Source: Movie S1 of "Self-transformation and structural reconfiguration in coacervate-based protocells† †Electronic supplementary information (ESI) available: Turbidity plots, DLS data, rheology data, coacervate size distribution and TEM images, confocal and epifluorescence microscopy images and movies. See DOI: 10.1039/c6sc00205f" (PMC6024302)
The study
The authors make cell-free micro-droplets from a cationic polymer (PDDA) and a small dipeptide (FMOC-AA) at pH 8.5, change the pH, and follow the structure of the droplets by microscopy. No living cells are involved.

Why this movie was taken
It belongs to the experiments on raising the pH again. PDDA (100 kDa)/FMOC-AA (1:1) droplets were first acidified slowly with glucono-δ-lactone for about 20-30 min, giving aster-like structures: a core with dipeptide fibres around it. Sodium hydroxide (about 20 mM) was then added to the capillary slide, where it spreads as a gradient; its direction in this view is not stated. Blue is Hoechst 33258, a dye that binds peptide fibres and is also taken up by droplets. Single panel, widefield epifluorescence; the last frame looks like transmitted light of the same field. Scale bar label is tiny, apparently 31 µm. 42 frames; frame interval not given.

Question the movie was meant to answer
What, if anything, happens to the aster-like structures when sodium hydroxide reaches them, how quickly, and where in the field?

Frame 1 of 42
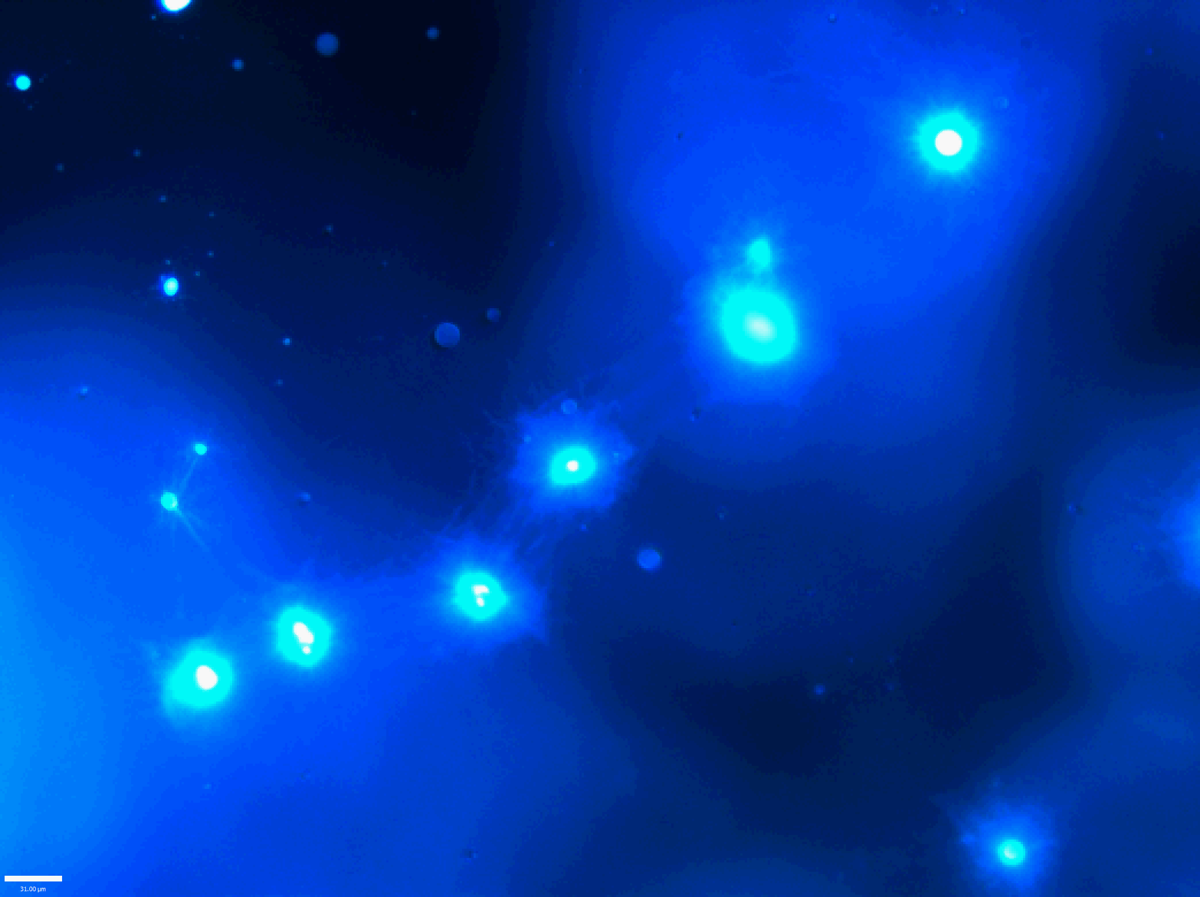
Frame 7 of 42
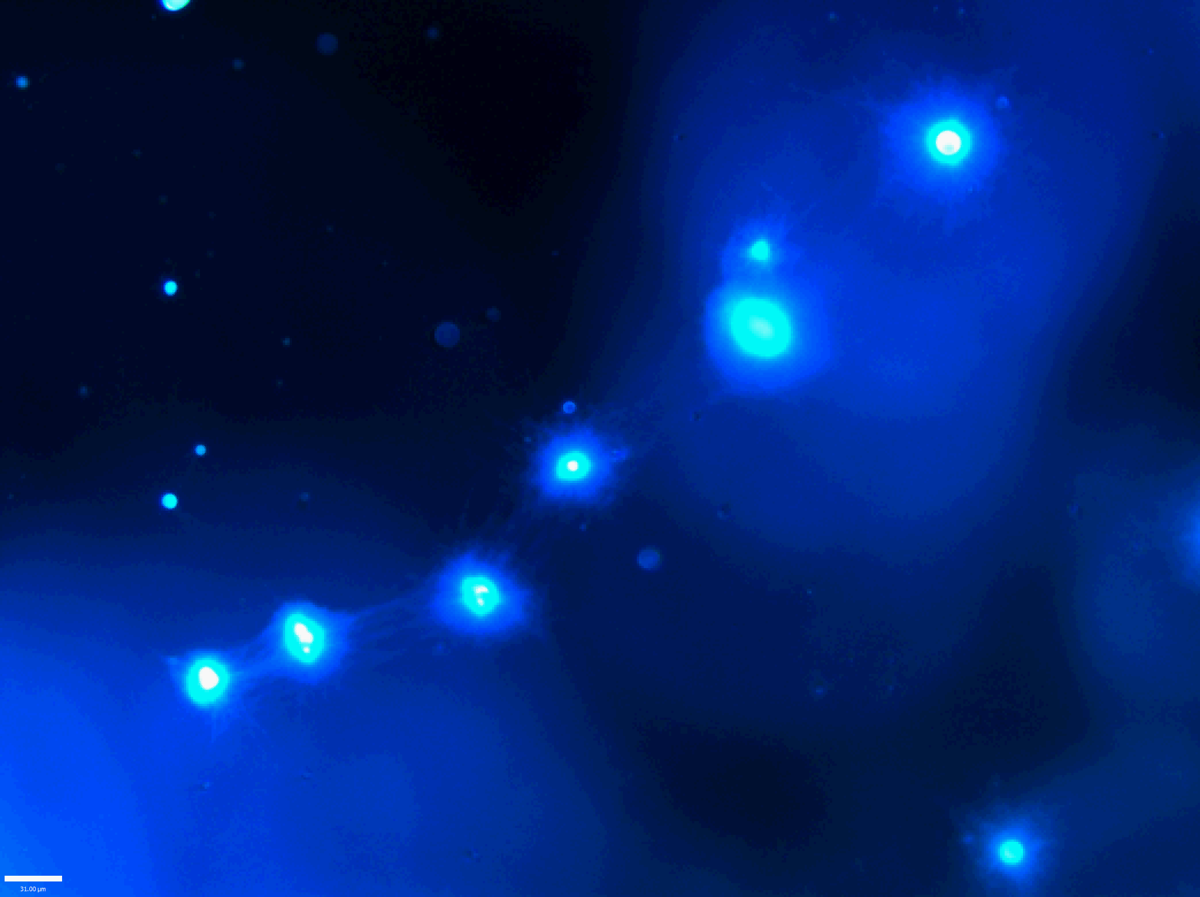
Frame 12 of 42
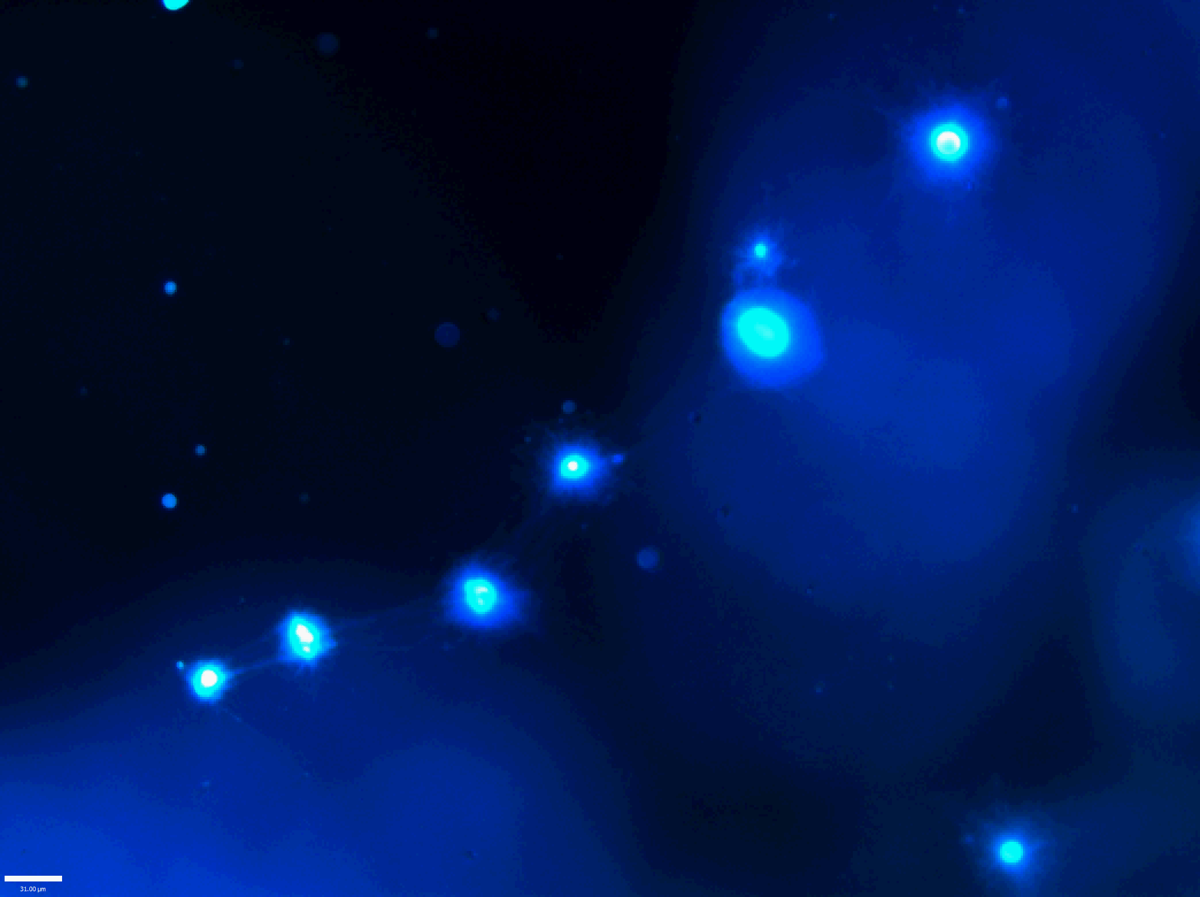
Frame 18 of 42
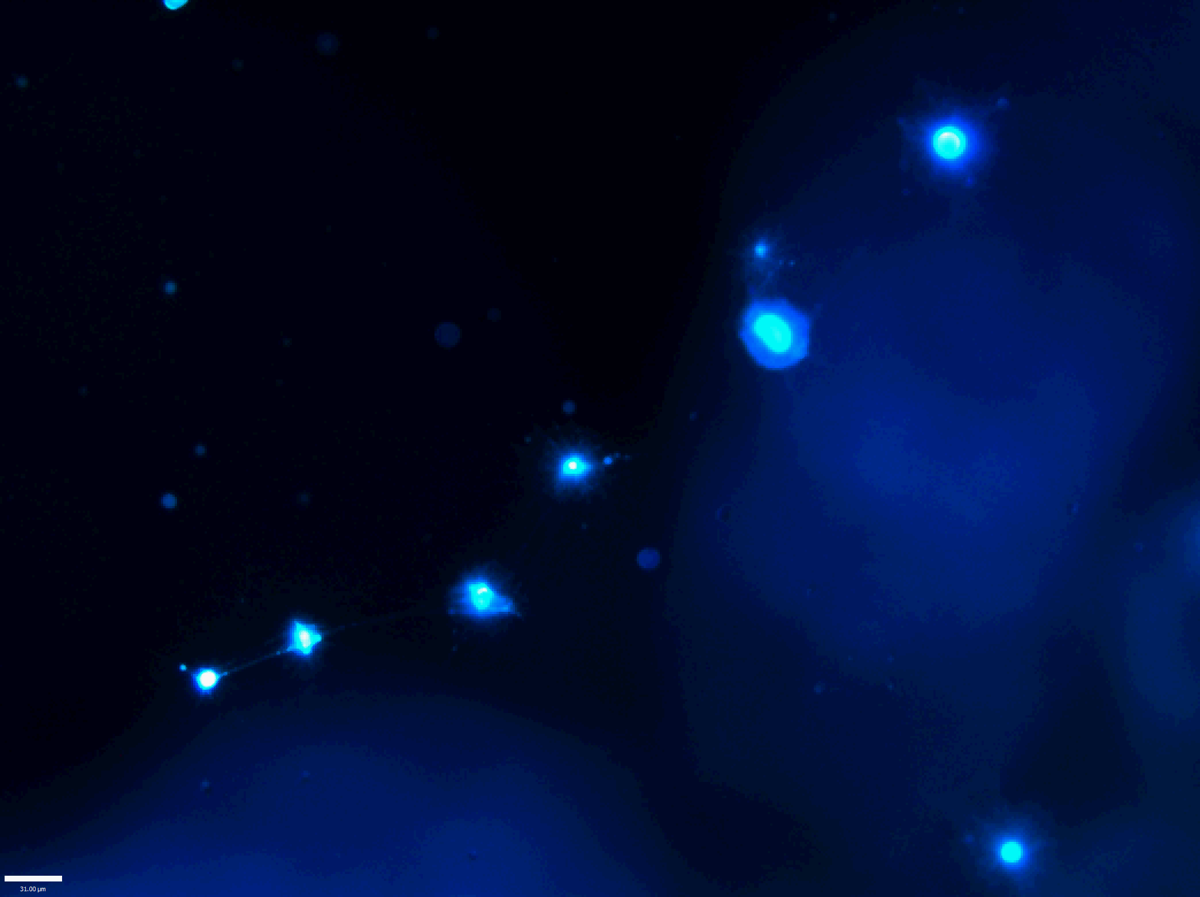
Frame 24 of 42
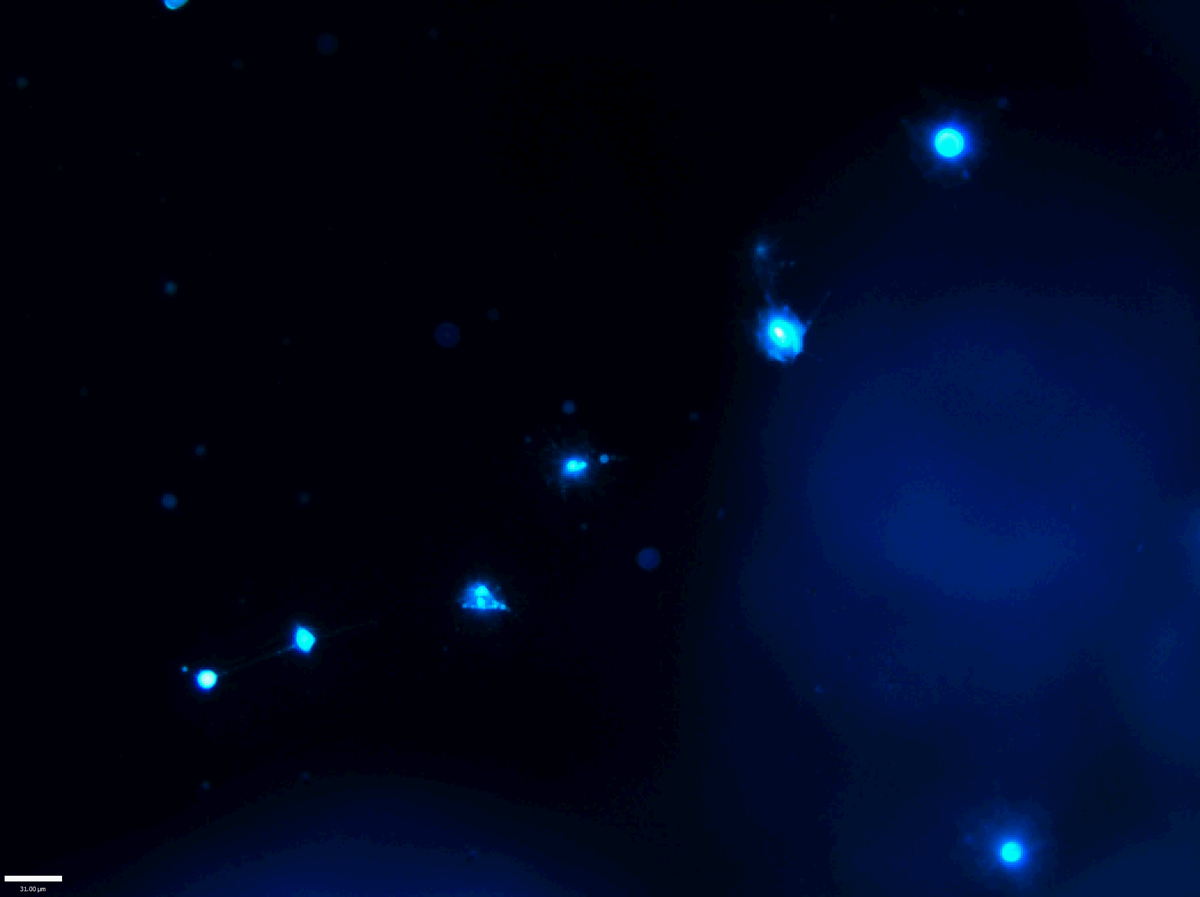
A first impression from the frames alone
An aster's place in the fibre network may predict whether it ends as one sphere or as fragments. Seen: asters bridged on two sides (the second in the lower-left pair, the angular one, and probably the central one) end as a pale oval, a row of separate beads and a few small spots, all weak in transmitted light. The leftmost aster with one bridge, and the upper-right and lower-right asters without obvious bridges, end as single round bodies with clear outlines; the largest body, tethered on one side, does too. Inference: bridges may draw core material outward during acidification, leaving too little or too anchored a core to round up. The sample is only about seven asters, and starting core size could explain the same split.

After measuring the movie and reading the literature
Fibre bridges not shown to predict droplet fate
When alkali dissolves the fibres around these star-shaped droplets, some become one sphere and some become several beads, but the number of fibre bridges does not reliably tell which: across two movies 5 of 10 well-bridged bodies broke up against 1 of 6 poorly bridged ones, too few to separate from chance.

The question was whether an aster's place in the fibre network decides whether alkali turns it into one sphere or into fragments. The test came out against a rule. In this movie and the one other available, 5 of 10 well-bridged bodies ended as several, against 1 of 6 weakly bridged, p=0.31. The odds ratio of 5 means that a moderate effect is not excluded, but these movies do not show one.

Part of the observation holds. Three of nine bodies (B, C and D) end pale in transmitted light, and all three have two or more links. The word fragments clearly fits only C. B is one oval with the area of its neighbour A, 221 against 222 px. D is mainly one sphere with a bud and an older satellite, while E, scored as a clean sphere, also has buds.

Several links were missed. E is joined to D and to a small aster above it. A small aster at upper left is linked on one side and sends a strand toward B on the other, yet ends as a sharp sphere. The original 3/3 against 0/4, p=0.029, was grouped after the outcome was seen; with corrected links it becomes p=0.17 for pale outlines and p=0.44 for multiple bodies.

The other movie has clear counterexamples. An aster pulled by three or more strands becomes one droplet, and by eye it is the one printed as Fig. 5a. An aster with one faint strand becomes two dots. Two bridged asters do split, after strands sweep over and stretch them.

Loss of core material along bridges is not supported: B's core starts about as large as A's, and the polymer lies in the core of the aster shown in Fig. 4d. I also tested whether the number of cores at the start sets the outcome. C's two cores coincide with its two main end bodies within about 2 px, but B's merge, and 4 of 10 single-core asters end multiple, p=0.56.

The paper already reports both outcomes and blames turbulent flow. Flow was not measured here. Static droplets moved 3 px or less, but E moved about 26 px, so local pulling or flow did act on it. What sets each fate remains untested.

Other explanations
Percentages are rough, and the causes may act together.

1. More bridges prevent rounding up (the proposal). For: B, C, D; odds ratio 5. Against: E, s1, and the centre aster of the other movie, the paper's own single-droplet example. About 10% as a general rule.

2. Bridges draw core material away. Against: B equals A in start and end area; polymer lies in the core, not strongly in fibres, of Fig. 4d. About 5%.

3. Small starting core. For: C and D. Against: B; s1 and s2 end sharp. Core areas are saturated, so it was not fitted. About 20% as a contributor.

4. Number of cores already present. For: C's two cores lie within about 2 px of its two main end bodies, and the fused pair of the other movie gives two spheres. Against, tested: B has two spots but ends as one; 4 of 10 single-core asters (top, Q1, Q2, bottom, all in the other movie) still end multiple; 2/3 vs 4/10, p=0.56. Not a rule; about 15% as a contributor.

5. Shear by the alkali flow (the authors). For: strands sweep over two asters before they split in the other movie; E moves about 26 px here. Against for C: nearby static droplets and C's cores stay in place. Flow was not measured directly. About 40% as the main cause in the other movie, 15% for C.

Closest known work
PMC6024302 (source, opened): nearest. Same system, same two outcomes; it blames turbulent flow and does not test bridges or give counts. What is left as new is only a negative check: in 16 bodies, bridge number does not reliably separate the outcomes.

PMC10539382 (opened, passages): oil droplets held out of round by fibrils in agarose until the fibrils break. Similar idea of fibres resisting rounding; different material, network not dissolving.

PMC8755537 (opened, passages): coacervates divide under flow and interface forces in heated pores. Physical division; no fibres or pH step.

PMC4490368 (not opened, search abstract only): liquid on a fibre breaks into droplets; relevant to bead rows.

Four searches returned no study linking bridge number to fate.

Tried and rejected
Core number as predictor of end bodies: failed, p=0.56. The two ways of counting disagree: peak counting gives two or more bodies for Q2 and the bottom aster, while a 30% threshold merges each into one; with merging, single-core asters ending multiple fall from 4/10 to 2/10, and the bridge contrast also weakens.

Half-maximum area as core size: rejected, background falls strongly. High-pass peak counts for F and G: unreliable, rim and halo give false peaks; frame-1 peaks in the other movie likewise. First transmitted-light patches for s1 and s2 were off-centre, redone.

Bridge scoring was by eye and not blinded. Neighbours are not independent, so Fisher values are only a guide. My first hand-in said five searches were planned; four were run and no such plan existed. It also left out E's 26 px movement when arguing that flow was weak.

